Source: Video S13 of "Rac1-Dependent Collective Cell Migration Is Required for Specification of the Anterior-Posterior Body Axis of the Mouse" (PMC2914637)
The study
The authors study the anterior visceral endoderm (AVE), a group of cells in the surface epithelium of the early mouse embryo that normally moves from the distal tip towards the embryonic/extra-embryonic boundary at about e5.5 to e6.0. They use tissue-specific deletion and live imaging of cultured embryos to ask what the small GTPase Rac1 does in these cells.

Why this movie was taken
It is a close-up of one cell, at the distal end of a Rac1 VE-deleted embryo (Rac1 floxed/null; Ttr-Cre/+, Rac1 removed in the visceral endoderm), for comparison with similar close-ups of wild-type cells. The embryo was dissected at e5.6. Green is the Hex-GFP transgene, which marks AVE cells. Each frame is an individual confocal section. Two panels: left, GFP alone; right, apparently the same view with the tracked cell pseudocoloured pink by hand. Frames are aligned on the centre of the cell body, so movement of the whole cell across the embryo is not shown. 12 frames, 10 min apart; clock in h:min, 0:00 to 1:50. No scale bar visible.

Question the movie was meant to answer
How do the shape and outline of this cell behave over time, including any projections?

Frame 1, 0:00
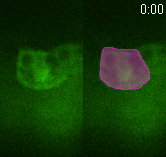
The AVE is a patch of visceral endoderm, the single-layered epithelium that covers the epiblast. In wild-type embryos at this stage, other work shows AVE cells leaving the distal tip for the embryonic/extra-embryonic boundary while staying within the epithelium, extending projections in the direction of travel. Rac1, when GTP-bound, normally drives branched actin assembly through the WAVE and Arp2/3 complexes, pushing out lamellar protrusions at a leading edge. Here Ttr-Cre has removed Rac1 from the visceral endoderm, so the movie tests whether an AVE cell without it can still polarise its outline and send out projections.

The cell still carries AVE identity, since it expresses Hex-GFP, and at 0:00 it is compact and broadly polygonal, with a rounded border on one side and flatter, angular ones elsewhere. Neither the GFP nor the traced outline shows a long projection; the blunt corner beside the neighbouring GFP-positive cell is probably just where the two meet. GFP fills the cytoplasm around several dark, rounded areas, probably the large vacuoles typical of absorptive visceral endoderm, and is strongest centrally, perhaps at the nucleus or in thicker cytoplasm. One optical section could miss a thin process above or below it, so whether the cell is truly quiescent depends on the coming frames.

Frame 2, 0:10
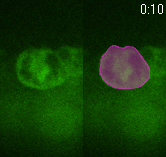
The cell relaxes towards a rounder outline without pushing anything out. The sharp corner on the side away from its GFP-positive neighbour is smoothed off, and the opposite border is now a more even curve, while the cell's overall width and depth barely change. Its free margin is free only of GFP-positive cells: in a wider view of the same embryo it faces proximally, away from the distal AVE cluster, so unlabelled visceral endoderm probably lies against it. There the cell shows only a shallow dent between two low bulges, far too small and blunt to count as a projection.

A cell whose cortex is under actomyosin tension tends to round up when no branched-actin front pushes against it, so this fits the loss of Rac1, though one 10-minute step cannot establish the cause. The same softened corner appears in the wider view, so the hand tracing alone does not explain it.

Inside, the dark, probably vacuolar areas have changed shape, and the one nearest the neighbour is now more clearly rounded. The cytoplasm or its vacuoles therefore probably still rearrange, even though the cell has no evident leading edge.

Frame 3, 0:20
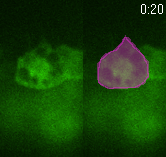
The cell now pushes out a short, broad-based peak from its free margin, where there was only a shallow dent ten minutes ago. The peak adds roughly a fifth to the cell's depth, and the opposite border stays nearly in place. In the GFP, the peak is a thin, faint rim around a dark, probably vacuolar compartment, and the sharp tip of the hand tracing lies in very weak signal.

This looks less like an actin-rich lamella than a local bulge, probably a vacuole displaced against the cortex or a pressure-driven, bleb-like swelling, neither of which needs Rac1. Rac1-independent actin assembly or residual Rac1 protein are also possible. The bright centre is rounder and the vacuoles are rearranged, but the wider view of the embryo, which seems to combine its focal planes, gains the same bulge at this step, so the bulge is probably new and not just exposed by a shifted section.

The rounding I described at 0:10 was not sustained: the side away from the neighbour is angular again. The outline is therefore changeable, but whether this peak extends or collapses remains open.

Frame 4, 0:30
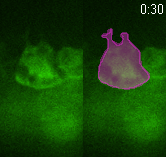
The cell now sends out two thin processes from its free margin, so losing Rac1 has not abolished its ability to make projections. One rises near the earlier peak. The other is new and forked in the tracing, reaching beyond the previous margin by over a third of the cell's former depth. The opposite border stays in place, so these are probably extensions rather than fibres left by a retreating edge, though a changed section could have brought existing processes into view.

Their GFP is very faint, making the fork uncertain. Such narrow processes suggest filopodia, which can form from bundled actin through Cdc42 and formins without Rac1; residual Rac1 is also possible. The bleb reading at 0:20 therefore explains at best the vacuolar bulge, still visible below.

The body also tapers toward the processes, and its neighbour-facing side turns concave, perhaps through cortical contraction. The dark strip there could be a gap or a vacuole. Two separate processes do not yet amount to a single, stable leading edge.

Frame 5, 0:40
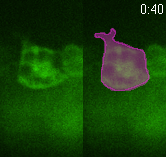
The cell withdraws one of its two processes and keeps the other, so its protrusive activity is now confined to the corner away from the GFP-positive neighbour. The process nearer the neighbour is gone, along with the bulge beneath it, leaving a straight, sloping margin. The surviving process reaches no farther outward, but its base is broader and its sideways branch looks longer. GFP now fills a tapered stem at this corner, making the stem more credible as a real extension of cytoplasm, though the fork itself remains barely above background.

Loss within ten minutes suggests that the process was unstable, perhaps because its actin was disassembled or it lacked firm adhesion; movement out of the section is also possible. Keeping one process could be an early bias in direction or simply chance.

The body becomes squarer and its neighbour-facing side loses most of its concavity, so any contraction there was brief. Dark compartments are again rearranged, most likely vacuoles shifting as the cell changes shape.

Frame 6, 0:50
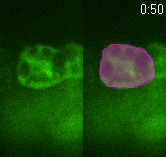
The cell withdraws its last process and returns to a smooth, compact outline, so the bias I considered at 0:40 did not become a lasting leading edge. The tapered GFP-filled stem has gone along with its faint fork, leaving a rounded shoulder, so this is more than a change in tracing. The stem is also missing from the wider view of the same embryo, which seems to combine its focal planes, so it was probably withdrawn and did not merely leave the section. The process was seen in only two frames, giving it a visible lifetime under 30 minutes. Without Rac1 this cell can probably still start projections but not stabilise them, perhaps because cortical tension pulls them back in when branched actin or adhesion is weak.

The traced body is also over a tenth wider, mostly toward the neighbour, where it now includes a large dark area. That may be an enlarged vacuole, but the boundary there is poorly resolved and part of the widening may be a tracing choice. The bright centre has become an angular band between dark compartments, which favours cytoplasm squeezed by vacuoles over a nucleus.

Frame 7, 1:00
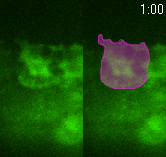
The cell sends out a short process again from the corner away from its GFP-positive neighbour, where the forked one was lost at 0:50. The new one is unbranched in the tracing and reaches about a quarter of the cell's depth. Faint GFP supports its base, and a strip of cytoplasm links that corner to the bright centre, but the tip is barely above background. The rest of the free margin bears only tiny points, too small to separate from tracing noise.

Reuse of this corner hints at a local bias, perhaps because it is free of contact with GFP-positive cells or retains actin-nucleating machinery. Repeated, short-lived attempts would fit weak stabilisation without Rac1. The rim and the glow from deeper GFP-positive cells also changed, but the wider view of the embryo shows the corner bare at 0:50 and extended again now, so this is probably a new extension and not the old process drifting back into the section.

The traced body loses most of its widening toward the neighbour, which strengthens the suspicion that this was partly a boundary choice. The large dark area there now looks like several smaller ones.

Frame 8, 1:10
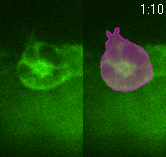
The cell now gathers its free margin into one broad peak with two short tips, replacing the slender corner process seen at 1:00. The peak sits inward from that corner process but over the stretch that bore the forked process at 0:30-0:40, so protrusion keeps returning to the same part of the margin, though not to one fixed point. Its base is convincing in the GFP: thin cytoplasmic bands enclose a dark, probably vacuolar compartment. The tips are faint, but a GFP streak rises with them and also appears in the wider view, so at least one is probably real.

As at 0:20, vacuole displacement or internal pressure could account for the bulge. Rac1-independent actin bundles may shape the tips, or the 1:00 process may have persisted and changed shape. The neighbour-side shoulder flattens into a slope and the opposite border forms a smooth arc, giving a teardrop shape that could reflect uneven cortical tension; this is not yet evidence of lasting polarity.

Cytoplasmic strands now link the compact bright centre to the rim between sharply rounded compartments. The bright glow below the cell has gone, but it came from deeper AVE cells, and the wider view shows the same remodelling of this cell.

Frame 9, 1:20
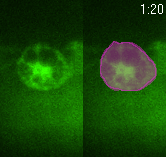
The cell pulls its broad peak and both tips back within ten minutes and returns to a compact, nearly round outline, the second such collapse after 0:50. Only a tiny point remains on the free margin, and the traced depth falls by nearly a quarter while the opposite border stays in place.

The two dark compartments beneath the peak, and the strand between them, are still recognisable, which favours real retraction over a large shift of section. They now sit rounded under a smooth rim, so a vacuole lying there is not enough to maintain a bulge. Cortical tension probably restores the round shape once local pressure or actin-based pushing fades, consistent with protrusions that are not stabilised without Rac1.

The body bulges slightly toward its neighbour, while a dark wedge opens between their free-side shoulders. The two cells may be partly separating there, but a vacuole in the neighbour or a changed section could look the same.

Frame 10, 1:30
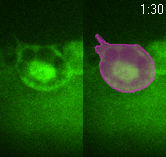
The cell again sends a thin process from the corner away from its GFP-positive neighbour, with a short blunt stub beside it. This is the third episode on this part of the margin, after 0:30-0:40 and 1:00-1:10, which strengthens the case for a local bias. The process reaches outward about a fifth of the cell's depth, and a faint GFP streak follows its lower part. Rac1-independent actin bundling could build it, but residual Rac1 remains possible, and nothing yet shows it will last.

The free margin flattens into a straight edge above the same two dark compartments, perhaps pulled taut between its corners, while the opposite border stays smoothly curved.

The bright centre is now a smooth oval, which favours a nucleus indented by vacuoles over the squeezed cytoplasm I preferred at 0:50. Its change in shape could partly reflect a shifted section. The neighbour's GFP now reaches closer and the dark wedge narrows, weakening the idea that the cells were separating.

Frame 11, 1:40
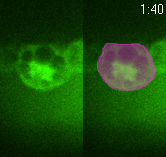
The cell withdraws both the process and the stub within ten minutes, its third return to a smooth outline after 0:50 and 1:20. The faint GFP streak at that corner is gone too, so the loss is not just in the tracing, though a thin process could have left the section. The corner can probably restart projections but not keep them, consistent with poor stabilisation without Rac1.

The free margin stays nearly straight and the body keeps its depth. Pull from the process is therefore unlikely to be what holds this edge flat; cortical tension or contact with the unlabelled cells that probably lie beyond it is more likely. The side away from the neighbour now bulges slightly, but broadly and without a tip.

The bright centre becomes angular, its edge notched where the dark compartments press in. This could be a deformable nucleus or squeezed cytoplasm, so the smooth oval at 1:30 did not settle its identity. The wedge beside the neighbour fills further with GFP, again arguing against separation.

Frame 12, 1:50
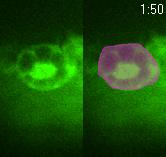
The cell ends the movie compact and without a projection. Its free margin is gently arched, and the corner that repeatedly sent out processes stays blunt. The only new outward change is a broad lobe facing the neighbour, where the tracing takes in a bright GFP patch. The cell's lower rim seems to run into this patch, so it could be cytoplasm gathered there, but it could equally belong to the neighbour, since the boundary is unclear. It has no tip and is not evidence of a leading edge.

The bright centre is oval again, and the compartment away from the neighbour looks rounder and wider. GFP in the cell is now about 60% brighter than at 0:00, having climbed since about 0:50. The neighbour and the whole embryo brighten too, so Hex-GFP is probably accumulating, or the display changed; focus on one cell is a poor explanation.

Over 110 minutes, this cell started projections several times but kept none beyond two frames. Rac1 loss therefore probably leaves it able to protrude but not to sustain a polarised front, though one cell cannot prove that cause. Centring hides travel here, but in the wider view the cell ends no farther from the distal tip than it began.

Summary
AVE cells travel within the visceral endoderm, and Rac1 normally drives the branched actin that pushes a leading edge forward. This Hex-GFP-positive cell, from an embryo with Rac1 deleted in the visceral endoderm, switched between a compact shape and brief, short outgrowths. It was compact at 0:00-0:10, bulged at 0:20, and bore two thin processes at 0:30. One remained at 0:40, and both were gone by 0:50. A short process followed at 1:00, a broad two-tipped peak at 1:10 and another process at 1:30. The outline was nearly smooth at 1:20 and free of projections at 1:40 and 1:50. The body stayed broadly polygonal to round, with dark, probably vacuolar compartments shifting inside it.

Filopodia-like actin bundles, pressure-driven bulging or residual Rac1 could start such outgrowths; Rac-deficient fibroblasts lose lamellipodia but still make filopodia [PMC3817791]. Cortical tension, unopposed by branched actin, probably helps restore the compact shape. These mechanisms are inferred, since neither actin, myosin nor Rac1 was labelled.

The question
The cell keeps a compact body whose outline changes modestly. Its projections are short, narrow or blunt, and transient: the longest, at 0:30-0:40, reaches about 0.4 of the cell's depth, and no episode of thin processes lasts more than two consecutive frames. Compact frames (0:00-0:10, 0:50, 1:20, 1:40, 1:50) recur between outgrowths (0:20-0:40, 1:00-1:10, 1:30). Including its processes, the cell is never more than 1.4 times as long as wide.

Two wild-type leading cells in companion movies are mostly two to four times as long as wide while projecting, and hold a long stalk for over an hour. Their fine branches also come and go within 10-20 minutes, so the lasting front, not branch turnover, is what this cell lacks. Wild-type cells can also become compact later. A wider view of this embryo, which seems to combine focal planes, confirms the main outgrowths and the losses at 0:50 and 1:20, and shows no net advance of this cell away from the distal tip. Faint tips depend on the tracing, frames are 10 minutes apart, and attributing the difference to Rac1 needs more cells.

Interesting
1. Outgrowths recur on the proximal margin, facing away from the distal AVE cluster, mostly on the part away from the neighbour (0:30-0:40, 1:00-1:10, 1:30). That is roughly the direction in which wild-type cells project, so some polarity may persist without Rac1, or contact with other AVE cells may suppress protrusion. Low to moderate confidence, because unlabelled cells probably touch this margin. Test with a membrane reporter, apical and basal markers and faster 3D imaging, then perturb Cdc42 or formins.

2. Dark compartments ring the bright centre and lie beneath the bulges at 0:20 and 1:10, yet two remain under a smooth rim at 1:20. In wild-type companion cells they cluster at the end opposite the projection, where other work places projections basally [PMC4216468]. Vacuoles may shape bulges without being sufficient for them, and the usual separation of vacuoles from the protruding end may be lost. Moderate confidence in the association, low in the cause, since viewing angle may differ. Label endosomes, F-actin and polarity markers, and inhibit contractility.

3. Hex-GFP in the cell rises by about 60% from 0:00 to 1:50, with the centre brightest and finally oval. The neighbour and the whole embryo brighten too, so reporter is probably accumulating, though a display change is possible. Whether the centre is a nucleus deformed by vacuoles or thick cytoplasm is unresolved. Low confidence. Test with a nuclear marker and calibrated whole-cell GFP from z-stacks.

